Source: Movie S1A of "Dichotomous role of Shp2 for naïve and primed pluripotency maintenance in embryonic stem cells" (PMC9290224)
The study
The authors compare naïve and primed pluripotency in mouse embryonic stem cells and test what Shp2, which acts in signalling downstream of the cytokine LIF, does in each state, using knockdown and a chemical inhibitor.

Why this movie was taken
It is one of three movies of wild-type cells in different media (LIF+2i, LIF only, no LIF). This one is LIF+2i, the standard naïve medium: LIF plus inhibitors of Mek1 and Gsk3β. The cells appear to be the OG2 line, in which GFP (green) is driven by an Oct4 promoter lacking its proximal enhancer and serves as a reporter of the naïve state. Naïve cells are routinely grown on gelatin-coated dishes. Single field, fluorescence only, live imaging with one image per hour; the printed clock runs from 0 to 58 h in the usable frames. Scale bar 250 µm.

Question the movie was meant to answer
How do colony shape and GFP signal behave over time in wild-type cells kept in LIF+2i?

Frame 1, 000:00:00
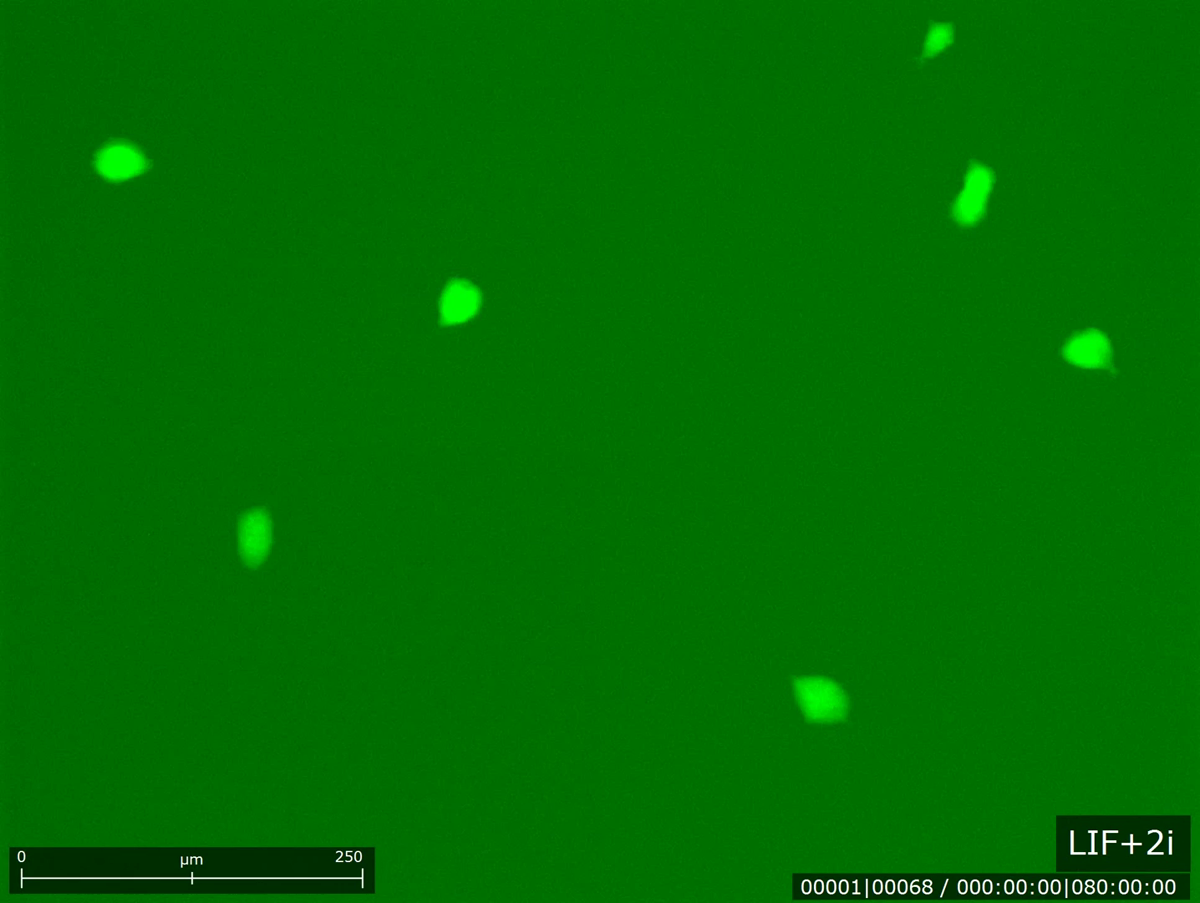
These are mouse embryonic stem cells held in naïve pluripotency, the state resembling the pre-implantation epiblast. LIF acts through gp130 and Jak to activate Stat3, which supports the naïve gene network, but the same receptor recruits Shp2, which feeds the Ras-Erk pathway that favours exit from that state; embryonic stem cells lacking Shp2 resist differentiation and phosphorylate more Stat3 after LIF (reviewed in PMC3924847). In LIF+2i, the Mek1 inhibitor blocks that arm below Shp2, while Gsk3β inhibition stabilises β-catenin and relieves Tcf3 repression of naïve genes. The Oct4-GFP reporter lacks the proximal enhancer, so its expression depends on the distal enhancer, which is used mainly in naïve cells. The movie asks whether dividing wild-type cells stay compact and GFP-positive here, giving a baseline for the media that lack 2i or LIF.

At the start, seven well-separated GFP-positive bodies show the reporter already on at low density. Most are about 35-50 µm long, large for one rounded stem cell, so they are probably small clumps of a few cells or spread single cells; the two-lobed one may be a pair. Short pointed tips on several suggest attachment to the substrate, presumably gelatin. GFP differs between them, which could reflect expression, thickness or focus. Unlabelled cells would be invisible, so GFP-negative neighbours cannot be excluded.

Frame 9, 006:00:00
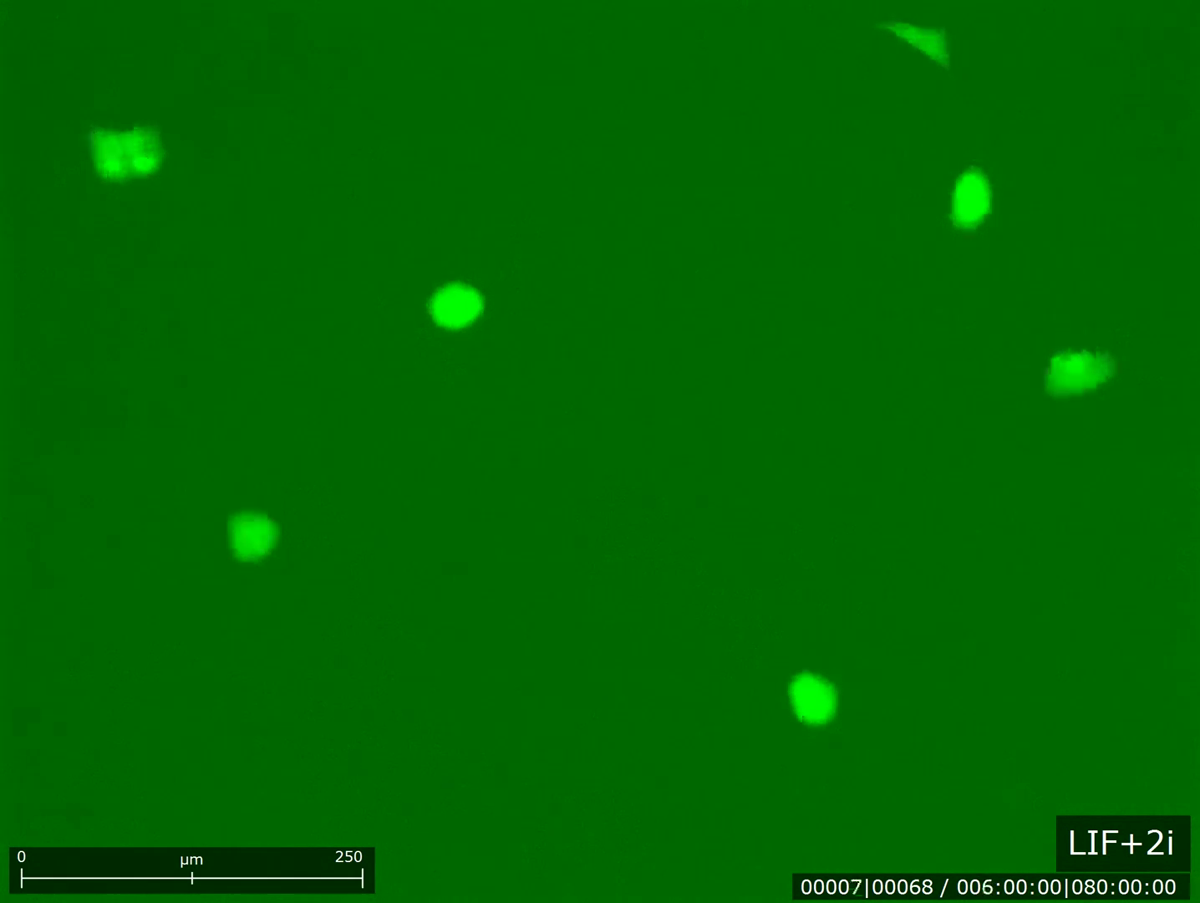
The cells are dividing and changing how they hold to the dish and to each other, while all seven GFP-positive groups persist. The clearest division is in the smallest body near the upper edge: at 2 h it is two small, bright, round daughters side by side, which by 3 h have flattened and elongated and by 6 h form one thin, spread patch. That body was therefore probably a single cell at the start, consistent with mitotic rounding followed by re-attachment.

The upper-left group opens into about four lobes, through division, loosening of a clump, or both. By contrast, the two-lobed body smooths into an oval, and the central and lower-right bodies lose their points and round up, probably as cell-cell adhesion, likely E-cadherin-based, and cortical tension outweigh spreading. The right-hand body becomes broader, ragged and dimmer, while rounded ones brighten. Since thickness alone could do this, these changes need not mean altered Oct4 reporter activity.

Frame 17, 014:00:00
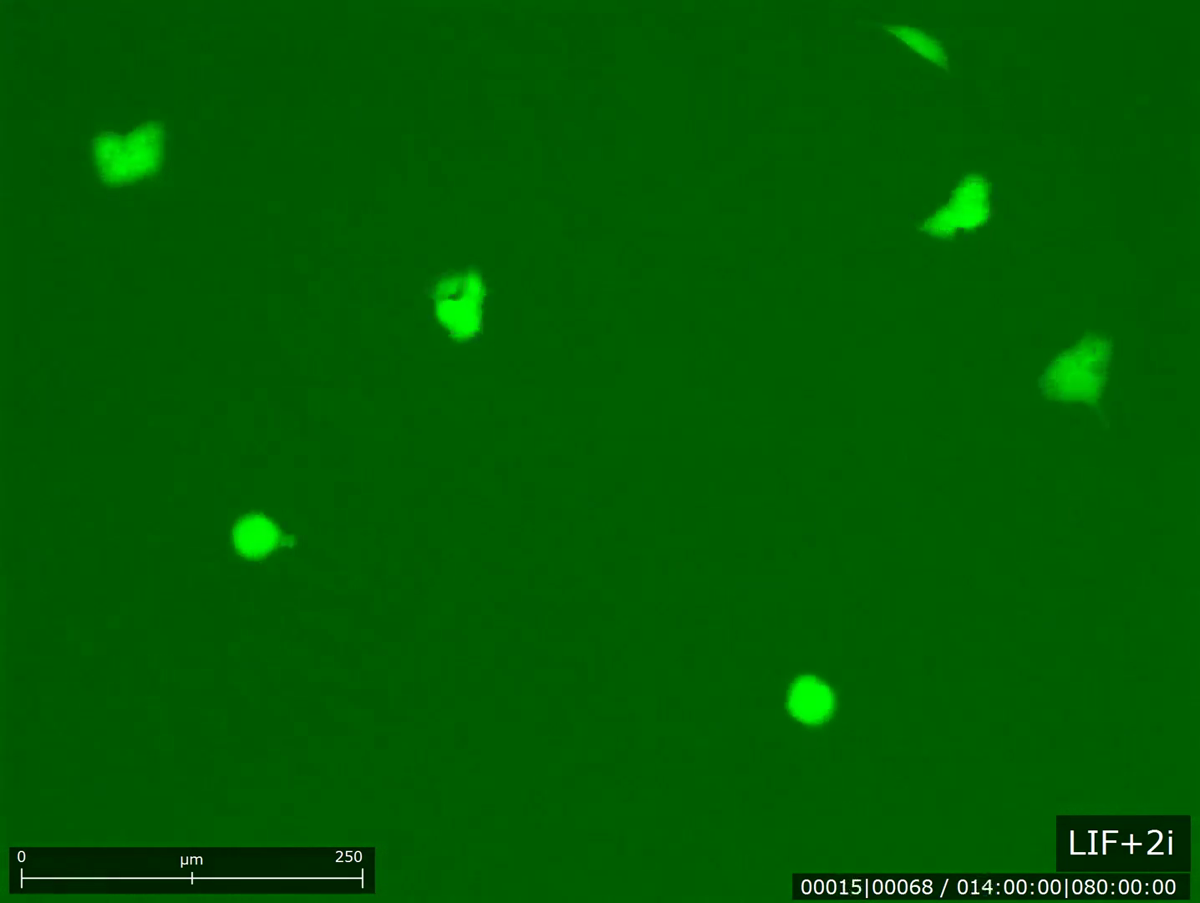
The stem cells alternate between compact clumps and looser, spread groups, and all seven groups keep the Oct4-GFP reporter on. The central clump holds together until about 11 h, breaks abruptly at 13 h into a bright body with two small round satellites, then flattens by 14 h into a larger, lobed group enclosing a gap. Cells rounding for mitosis and re-attaching would explain this speed, though blebbing or brief loss of cell-cell contact could look similar. The clump beside the upper-right edge follows a similar course: it contracts at 7 h, is clearly two-lobed at 8 h, then elongates. At 12 h it pulls apart into two bodies that have rejoined by 13 h, so its cells break and remake contact within an hour, with or without another division.

The lower-left and lower-right clumps stay round for hours, too long for ordinary mitosis, so they are probably compact, adherent colonies. The lower-left one puts out a short side process by 14 h, and the dim right-hand group re-spreads with a thin tail, so compaction is reversible. The thin patch shows no second division 12 h after its first, and net growth remains modest.

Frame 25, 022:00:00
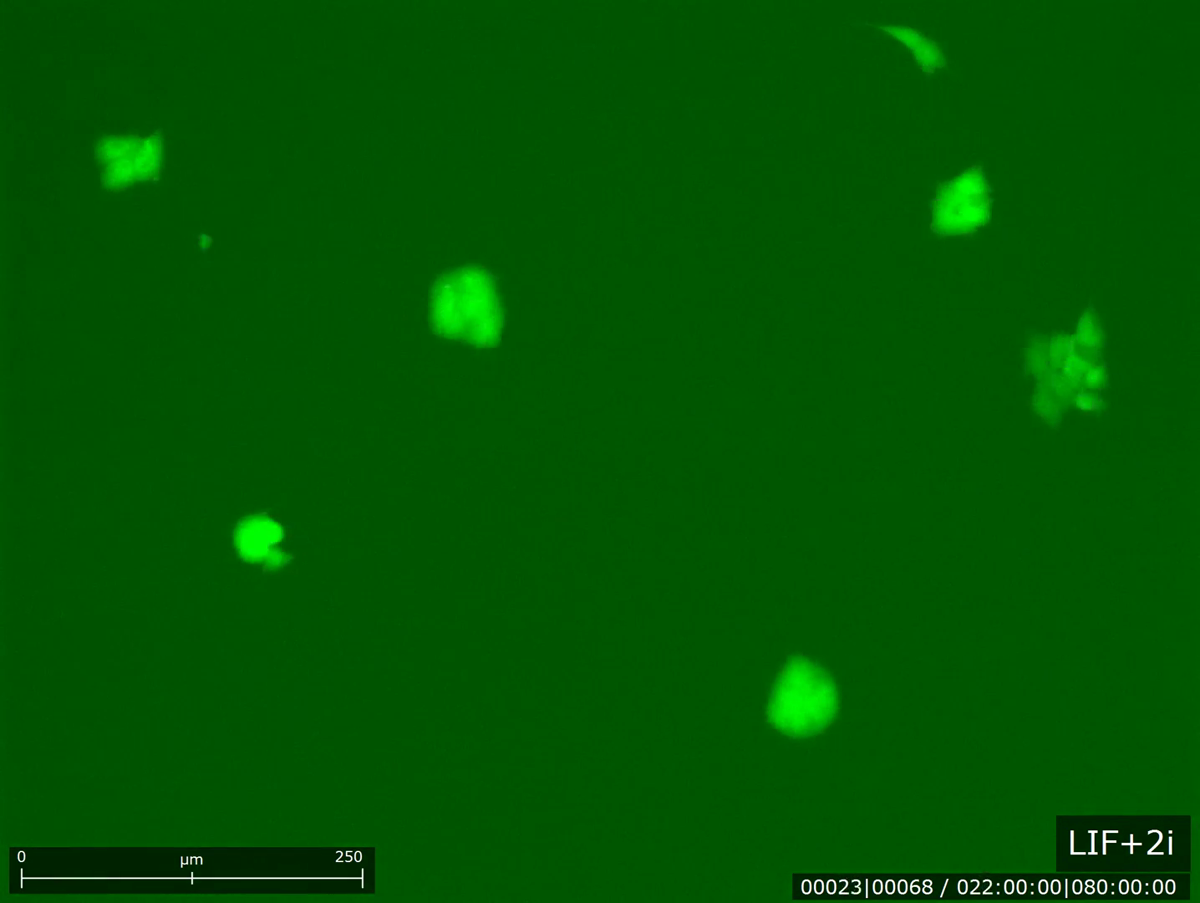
The stem cells are now building multicellular colonies, and all seven groups keep the Oct4-GFP reporter on. The lower-right clump repeats the central clump's earlier course: at 15 h it buds one small, bright, round body beside a rounded lobe, by 17 h it has flattened, and by 22 h it is about 55 by 63 µm, up from 40 µm. The central colony also widens, to about 57 by 62 µm, and shows internal lobes, probably individual cells. This repeated sequence favours mitotic rounding followed by re-spreading, although flattening alone enlarges the footprint and thins the signal. The lower-left clump becomes notched with a small side body at 22 h, possibly starting the same step.

The right-hand group loosens into many distinct cells, with a bright round one at 17 h, another at 21 h and several small ones at 22 h, suggesting weaker cohesion plus division. The upper-left group does not grow: from 16 h one of its cells draws in, and it buds a small, bright sphere at 17-19 h that is gone by 20 h, so blebbing, shedding or cell death may offset growth. A fragment near the group at 21-22 h had already appeared near the field's upper edge at 20 h, so it probably drifted in from elsewhere. The thin patch remains undivided 20 h after its division, long for naïve stem cells.

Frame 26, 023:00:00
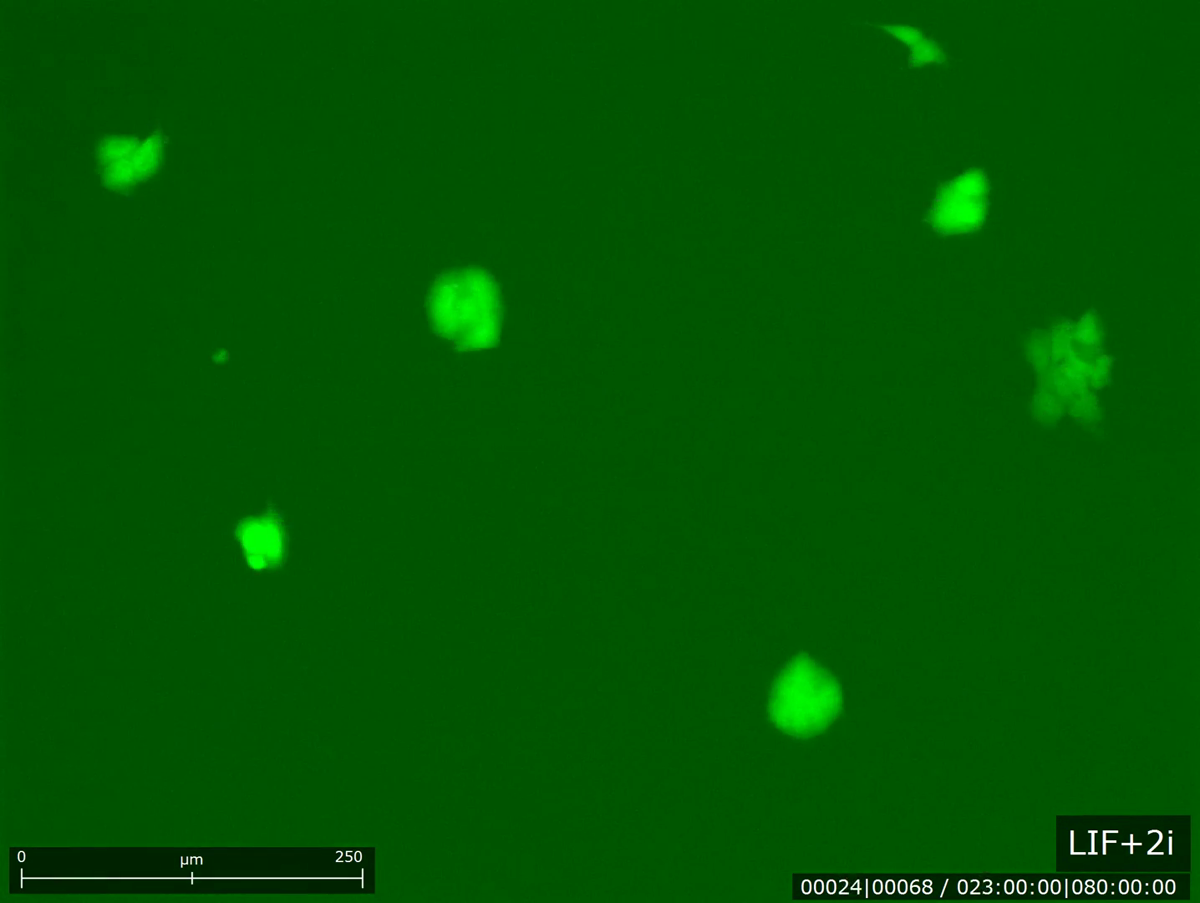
The stem cells keep rearranging within their colonies while all seven groups hold the Oct4-GFP reporter on. The lower-left clump changes most: its notch closes, a small, bright, round body sits at its lower edge, and faint processes reach from the opposite side. This fits a cell rounding for division beside others starting to spread, as in the central and lower-right clumps earlier, but blebbing is not excluded and no separated daughter pair is visible. In the right-hand group, the bright round cells seen at 22 h are gone and the group is more evenly dim and star-shaped, as expected if they re-flattened after mitosis; their lost brightness therefore need not mean lost reporter activity.

The small fragment has moved about 85 µm further on the same heading, after 70-90 µm in each of the two previous hours. Such steady travel is too fast for likely stem-cell crawling, so it is probably a detached cell or debris drifting in the medium past the colonies. The central and lower-right colonies barely change.

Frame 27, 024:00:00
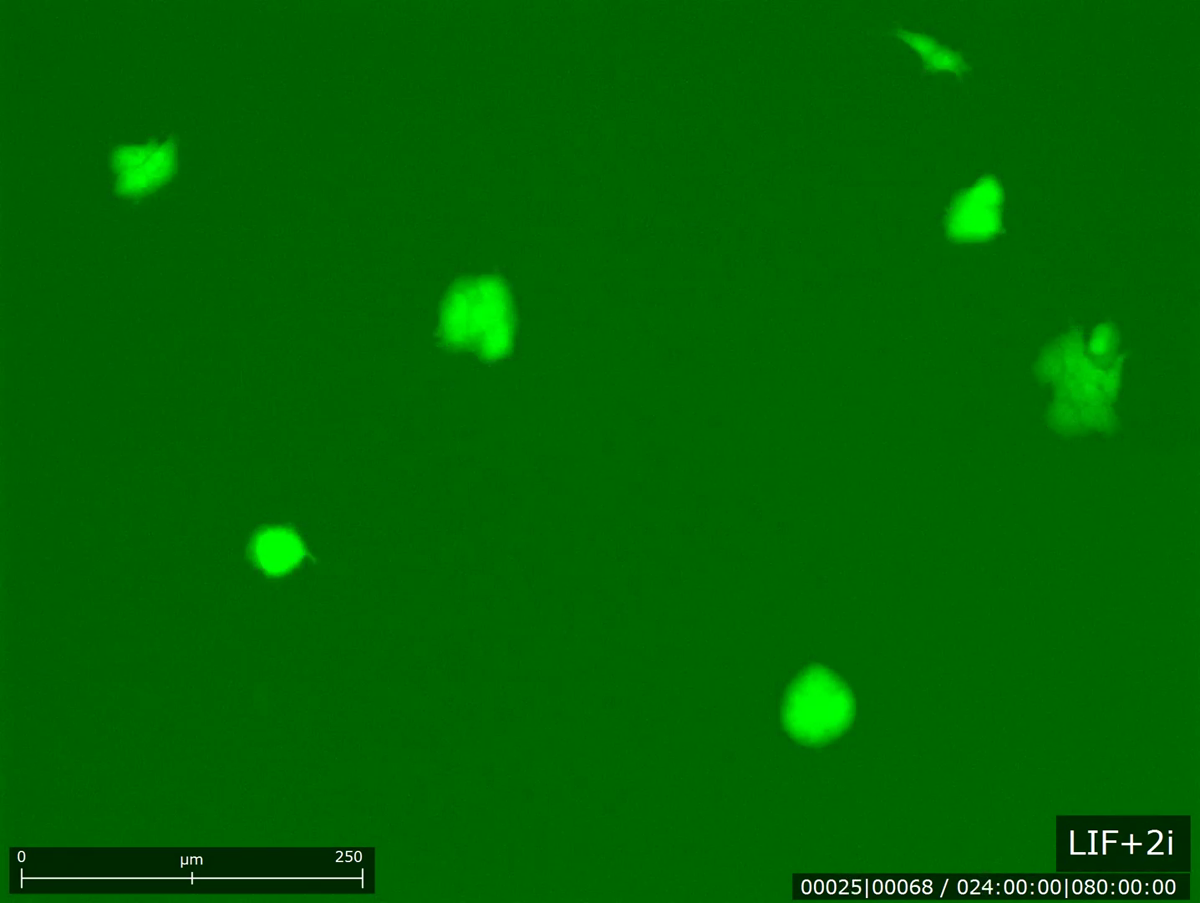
The lower-left stem cells pull back into a compact ball instead of spreading. The small body at their edge and the faint processes are gone, leaving a smooth sphere about 40 µm across with one thin process. The cell may have divided and its daughters been drawn back in by cell-cell adhesion and cortical tension, or a bleb may have retracted. No daughter pair was seen and the footprint is unchanged, so my suggestion that this clump was starting to divide and spread is weakened.

In the loose right-hand group, one cell now stands out as a bright, sharply outlined oval at the upper edge, where an elongated cell already lay at 22 h. It could be rounding for mitosis or sitting on top of its neighbours; one hour cannot tell them apart. The central colony's lobes are more distinct, while the lower-right colony loses its point, as adherent cells adjust their contacts.

All seven groups remain GFP-positive. The whole field has jumped about 12 µm and the background has risen, so the dish was probably handled, perhaps to refresh the medium. The brighter groups therefore do not show increased Oct4 reporter activity, and the drifting fragment may simply have been washed away.

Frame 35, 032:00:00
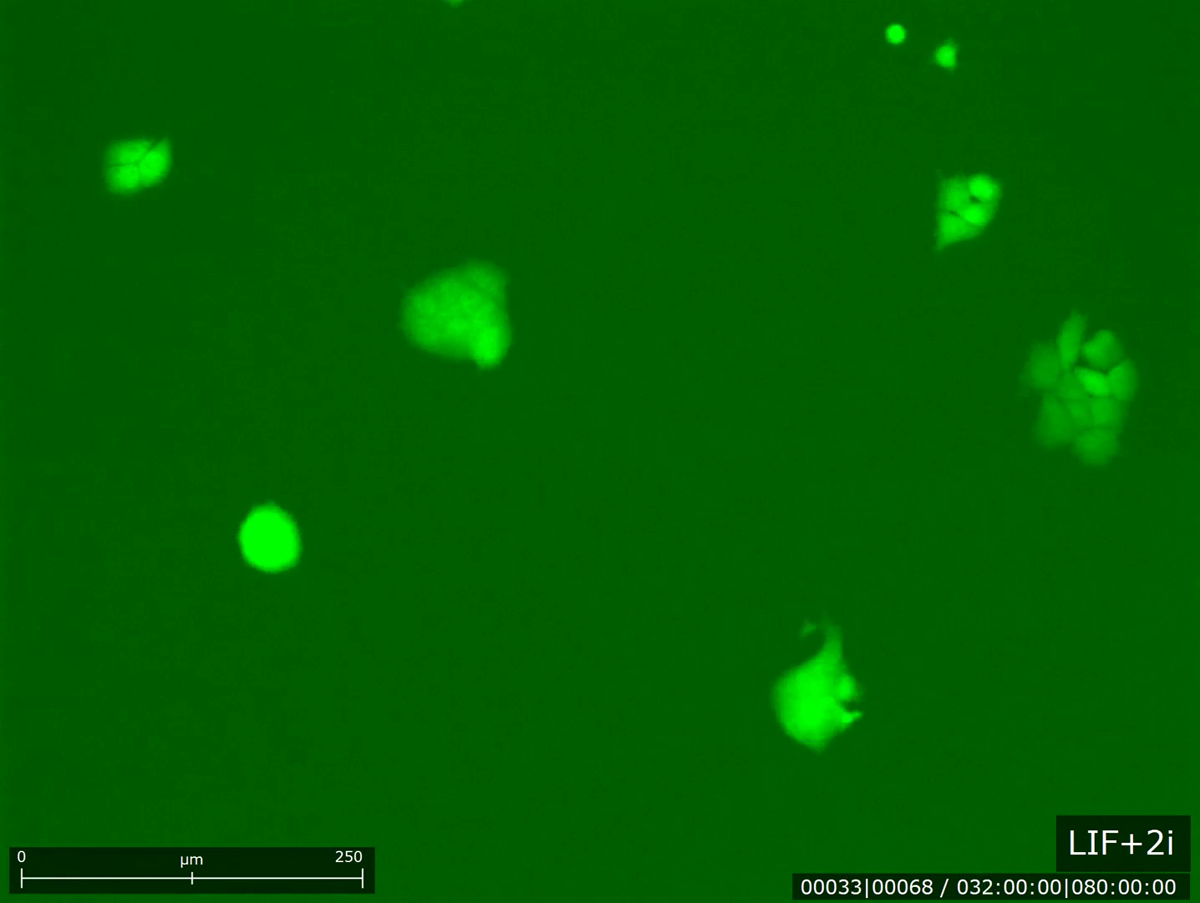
The stem cells are enlarging their colonies through bursts of loosening and re-spreading, and all seven groups keep Oct4-GFP on. The central colony turns lumpy at 27 h and opens around bright, round bodies with a fragment outside at 28 h. It then flattens to about 80 µm across, up from about 60 µm. The lower-right colony, compact at 31 h, breaks open within an hour. These bursts come about 15 and 17 h after each colony's last, roughly a stem-cell cycle, so partly synchronous divisions are plausible, though contraction or blebbing remains possible.

The thin patch separates into two elongated cells by 25 h without visible rounding, so it probably held both original daughters all along. One contracts at 30 h into a small, bright sphere at 31-32 h, entering mitosis or detaching to die. The right-hand group expands to about 85 by 110 µm, with a bright pair inside at 31 h suggesting a division. The bright oval at its upper edge keeps its outline throughout, now capping a rounder, dimmer body, and yields no daughter pair, so it was not rounding for mitosis. The lower-left ball grows but stays compact, while the upper-left group shows clearer cell borders and little growth.

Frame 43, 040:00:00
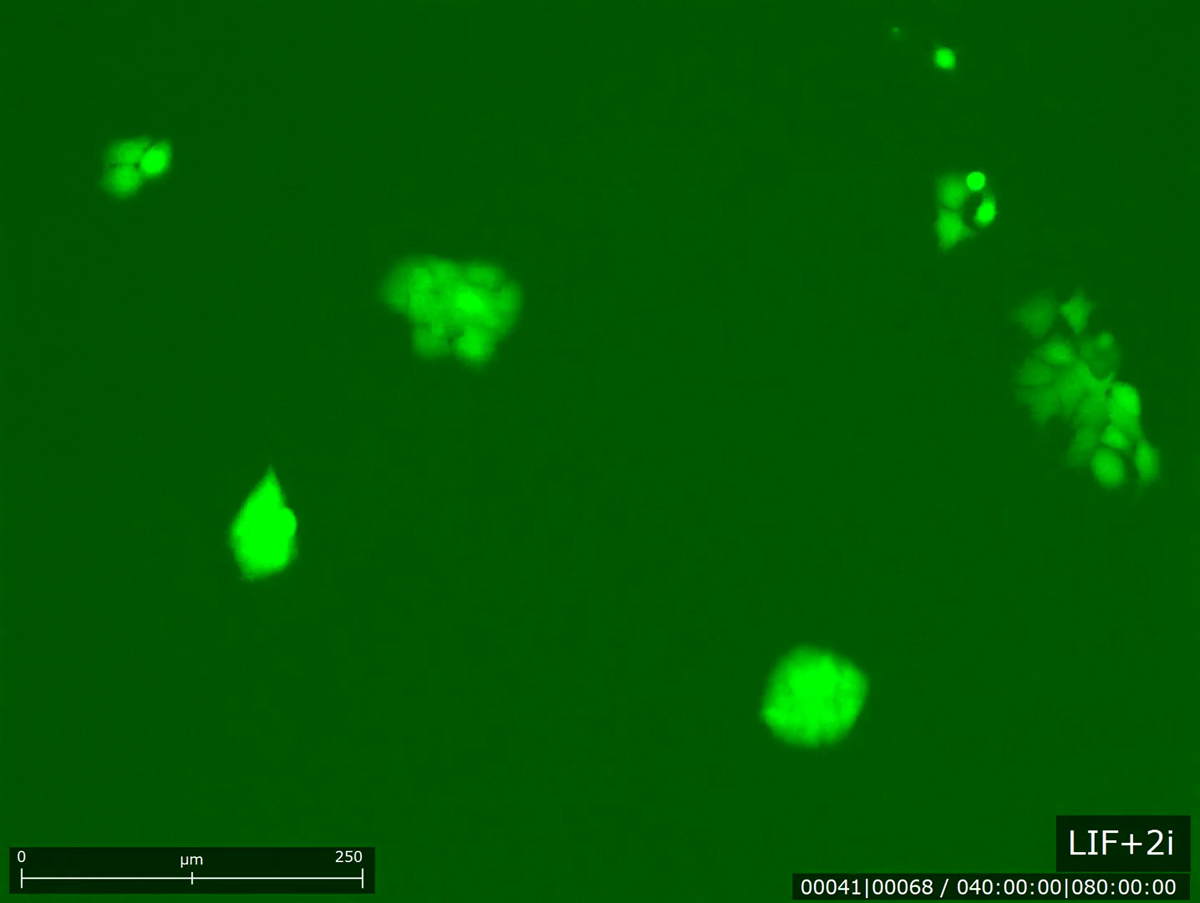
The stem cells are diverging: large colonies keep growing while small groups stall or lose cells, although all seven groups still contain Oct4-GFP-positive cells. The bright sphere from the thin patch is only a faint speck by 33 h and does not recover, which favours death or detachment over mitosis. Its undivided sister draws in to a ball about 20 µm across.

The lower-right cells withdraw their process within an hour of breaking open, but a ragged cluster of bright bodies remains at the edge. It dwindles and is gone by 38 h, reabsorbed or shed as dying cells, leaving a compact colony about 75-80 µm across. The central colony shows a touching pair of bright, round cells at its edge at 34 h that flatten within an hour, the clearest sign of division here. It extends and withdraws processes, then widens to about 105 µm; a bright sphere at 39 h is gone an hour later, consistent with another mitosis. The loose right-hand group lengthens to about 145 µm, its cells spreading and probably dividing, while the former bright oval shrinks to a bead on its dim, round body.

The upper-right cells separate, and one is a small sphere from 38 to 40 h, dividing or dying. The lower-left ball grows a point and a side bulge, but its saturated GFP hides internal divisions.

